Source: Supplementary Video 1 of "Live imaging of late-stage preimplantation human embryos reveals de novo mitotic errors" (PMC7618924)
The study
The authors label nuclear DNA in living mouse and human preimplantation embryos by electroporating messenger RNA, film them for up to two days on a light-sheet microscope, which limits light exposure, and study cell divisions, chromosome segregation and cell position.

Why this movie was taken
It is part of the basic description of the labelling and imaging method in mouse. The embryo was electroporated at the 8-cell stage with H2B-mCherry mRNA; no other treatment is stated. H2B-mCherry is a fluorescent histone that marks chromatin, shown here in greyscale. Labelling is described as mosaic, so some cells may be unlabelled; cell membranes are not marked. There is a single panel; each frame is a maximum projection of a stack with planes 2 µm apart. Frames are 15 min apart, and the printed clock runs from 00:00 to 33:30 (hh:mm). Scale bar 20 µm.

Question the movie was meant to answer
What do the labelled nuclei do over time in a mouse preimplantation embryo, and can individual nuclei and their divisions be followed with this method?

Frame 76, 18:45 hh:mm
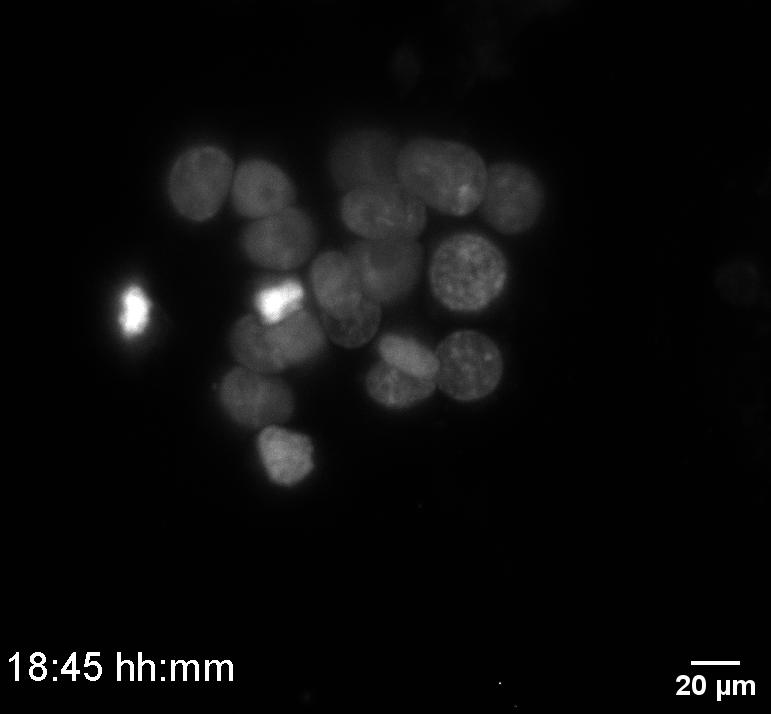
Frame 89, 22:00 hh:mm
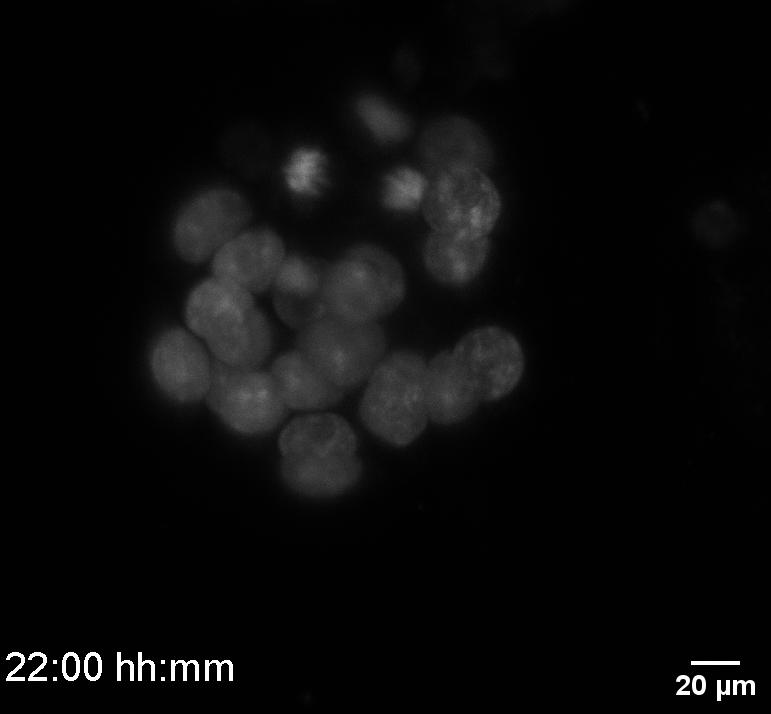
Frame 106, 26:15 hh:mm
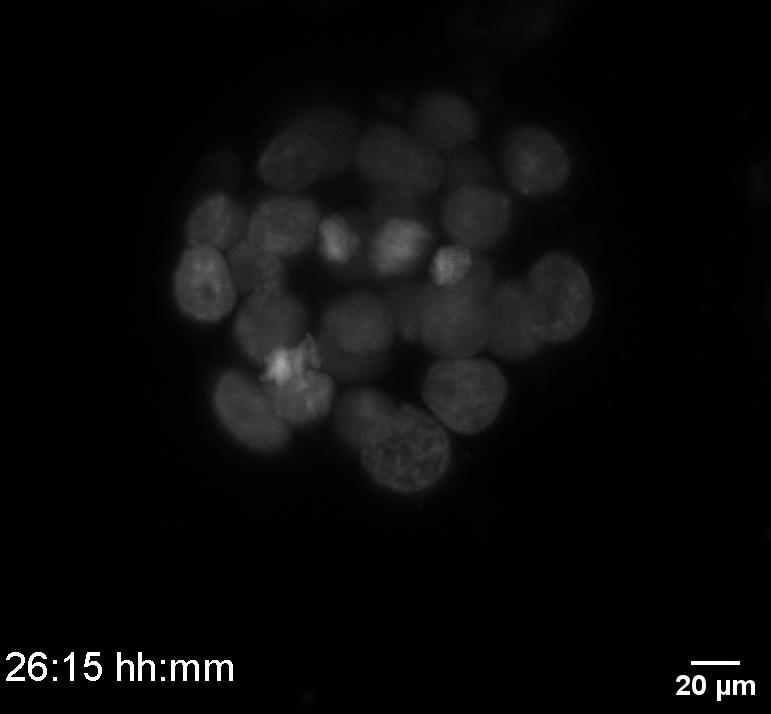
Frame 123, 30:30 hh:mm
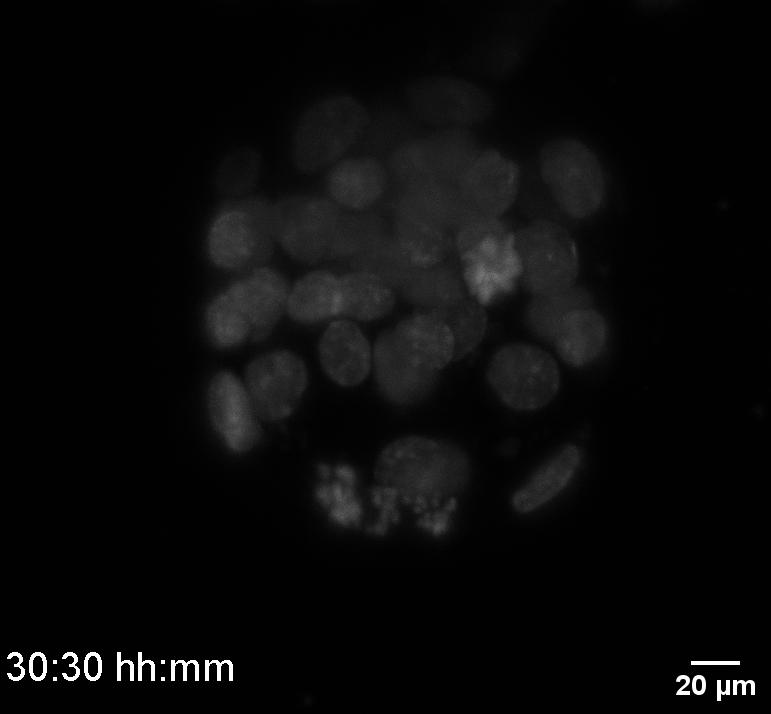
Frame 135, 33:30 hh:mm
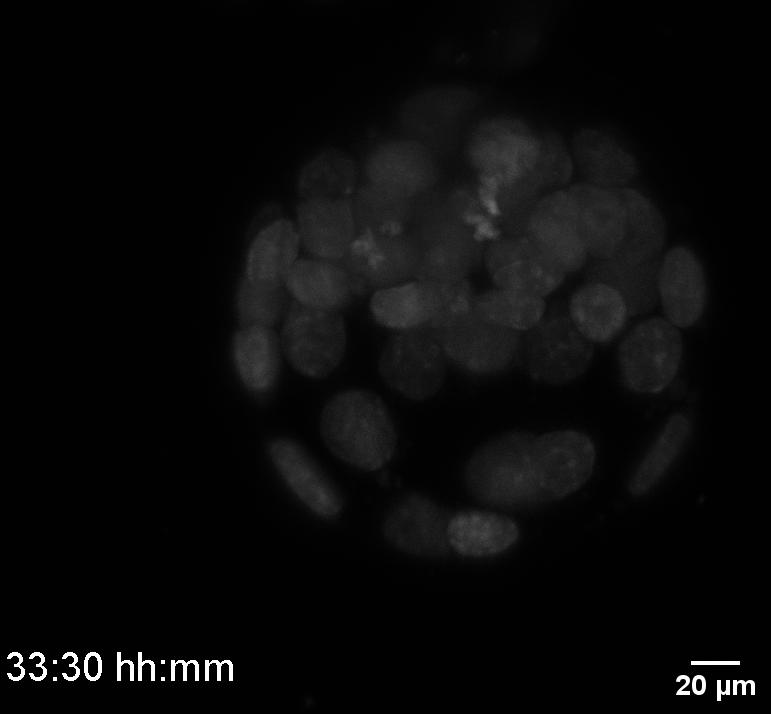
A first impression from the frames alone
Prolonged mitosis with scattered chromosomes that re-form nuclei without a visible anaphase. Seen: one cell is in mitosis by 26:30 and holds a plate-like array from 27:30 to 28:30, and a second array lies against it at 28:30. Clumps are strewn along the pole at 29:30 and 30:30, regroup by 31:30-32:30, and by 33:30 are a granular and a dim nucleus. Most other cells here segregate within about an hour. Established: prolonged checkpoint arrest can end in slippage to a tetraploid cell. Inference: one or two mural trophectoderm precursors may have slipped. If so, this is a possible route to polyploid cells that differs from programmed giant-cell endoreduplication. Late or unequal segregation of one cell is not excluded.

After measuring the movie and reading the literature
Stalled embryo cell scatters chromosomes, then rebuilds nuclei
In one mouse blastocyst, chromosomes of a stalled cell in the outer wall lined up, scattered and gathered again over four to five and a half hours and ended as two unequal nuclei; this may be the division failure ("slippage") that the paper already reports, but the movie cannot rule out a late, unequal division.

The tests that would establish slippage are missing or do not support it. There is no stack to exclude an anaphase and no membrane marker to count cells. The one test I could run, chromatin signal, did not show doubling: the granular nucleus that forms has 91-106k units, within the range of three normal daughters in the same movie (33-143k). I withdraw my earlier estimate based on one daughter.

What is seen is one event. A cell at the mural pole shows prophase chromatin at 26:15, an array at 26:30 and a tidy plate from 27:30 to 28:15. The three other mitoses I followed nearby all separated within about 1-1.5 h; the paper's mean for mouse mural cells is 50 min. Here a second mitotic cell moves alongside by 28:00, and after 28:30 the two cannot be told apart. From 29:15 the chromosomes come apart. Measured alike in every frame, they span 63-77 px as an ordinary array, 180 px at 30:00, and 58-69 px at 32:00-32:15. Two touching masses at 31:45 become a granular nucleus and a dimmer, larger one. Mitosis lasted about 5.5 h, or about 4 h if the chromatin is the second cell's. Frames are not repeated, and the chromatin is unsaturated.

So prolonged, disordered mitosis is secure. Slippage of one cell is my leading reading, at 0.42, only slightly ahead of a late and unequal division at 0.33; two cells both failing remains possible. The first reader named these doubts.

The authors' arrowed mouse slippage cell also loses chromosomes before re-forming a nucleus, after more than nine hours, and a neighbour appears to do likewise. But the arrowed cell makes one nucleus, not two. A cell delayed to two and a half hours in Supplementary Video 3 makes a clear anaphase without scattering.

The general idea is already in the paper: slippage in 3 of 255 mouse trophectoderm divisions, and the suggestion that it adds to endoreduplication as a source of tetraploid cells. The passages read do not mention this cell; no figures were available to me, and the one page of the Reporting Summary I viewed is silent on it.

What is left is the scattering of an aligned plate and the two-nucleus outcome. In human cell lines held in metaphase, scattering follows uncoordinated loss of chromatid cohesion, and exit can give two or three chromatin masses. That mechanism here is untested. The original stack, then centromere and membrane markers, would decide it.

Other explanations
(1) Late, unequal segregation of one arrested cell into two daughters. FOR: two touching masses at 31:45, two nuclei at 33:30, granular nucleus like a normal daughter in signal and area. AGAINST: masses do not move apart and no paired plates are seen. 0.33.
(2) Both A and B arrested, each giving one nucleus. FOR: B is not seen as a separate array after 28:30, no normal daughters of B were traced, two chromosome groups are often visible (30:00, 31:00), and the two nuclei decondense out of step. AGAINST: granular + dim signal (99-121k at threshold 25) is low for two undivided cells, though the sum misses much of the dim nucleus. 0.18.
(3) Dying cell. FOR: clumps and fragments. AGAINST: chromosomes regroup and a granular nucleus persists, but only about 1.25 h is filmed afterwards. 0.05.
(4) Overlap of several normal mitoses in projection. AGAINST: the pole holds no other mitoses after 29:30, and extent rises and falls over 14 frames. 0.02.
Cause: light, electroporation or H2B overexpression cannot be excluded. The paper finds no difference in developmental timing, n = 10 embryos per group, which does not test single mitoses.

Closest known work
NEAREST: PMC7618924 (opened): same label, embryo type and microscope; reports slippage in mouse trophectoderm and proposes it as a route to tetraploidy. Left over: an aligned plate that scatters, and an outcome of two unequal nuclei, seen once.
PMC3149067 (opened): in perturbed human cell lines, long arrest at a full plate leads to scattering by uncoordinated cohesion loss; cells die or exit, with chromatin in two or three masses. Same order of events. Differs: drugs or mutants, 10-25 h, no embryo.
PMC10965688 (opened): weak spindle checkpoint in mouse zygotes and 2-cell embryos; low nocodazole arrest up to 10 h, cyclin B loss likened to slippage. Differs: earlier stage, drug, cells reach anaphase.
PMC6972754 (abstract only): segregation errors in early mouse cleavage.
PMC3492190 (abstract only): cohesion fatigue in drug-arrested cells.

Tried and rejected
Followed B after 28:30 with contrast and log crops: inseparable from A. Tested whether the final chromatin is one undivided cell's worth: first estimate used only C's daughter; with three normal divisions the result does not discriminate, so withdrawn. An earlier label for C at 28:15 (x 475, y 400) was wrong: a check shows C's array coming from the right. Tested whether the dim final nucleus was a passing neighbour: the two interphase nuclei of the pole stay together at the right to 33:30 and the dim one takes the looser mass's place, so it most simply derives from the scattered chromatin (inference). Sums over thresholds while scattered follow compaction, not DNA: rejected. Chromosome counting rejected: 30-33 peaks scattered against 20-22 in A's early array, unresolved. Printed scale bar not used: 75-85 px nuclei would be about 30 µm.

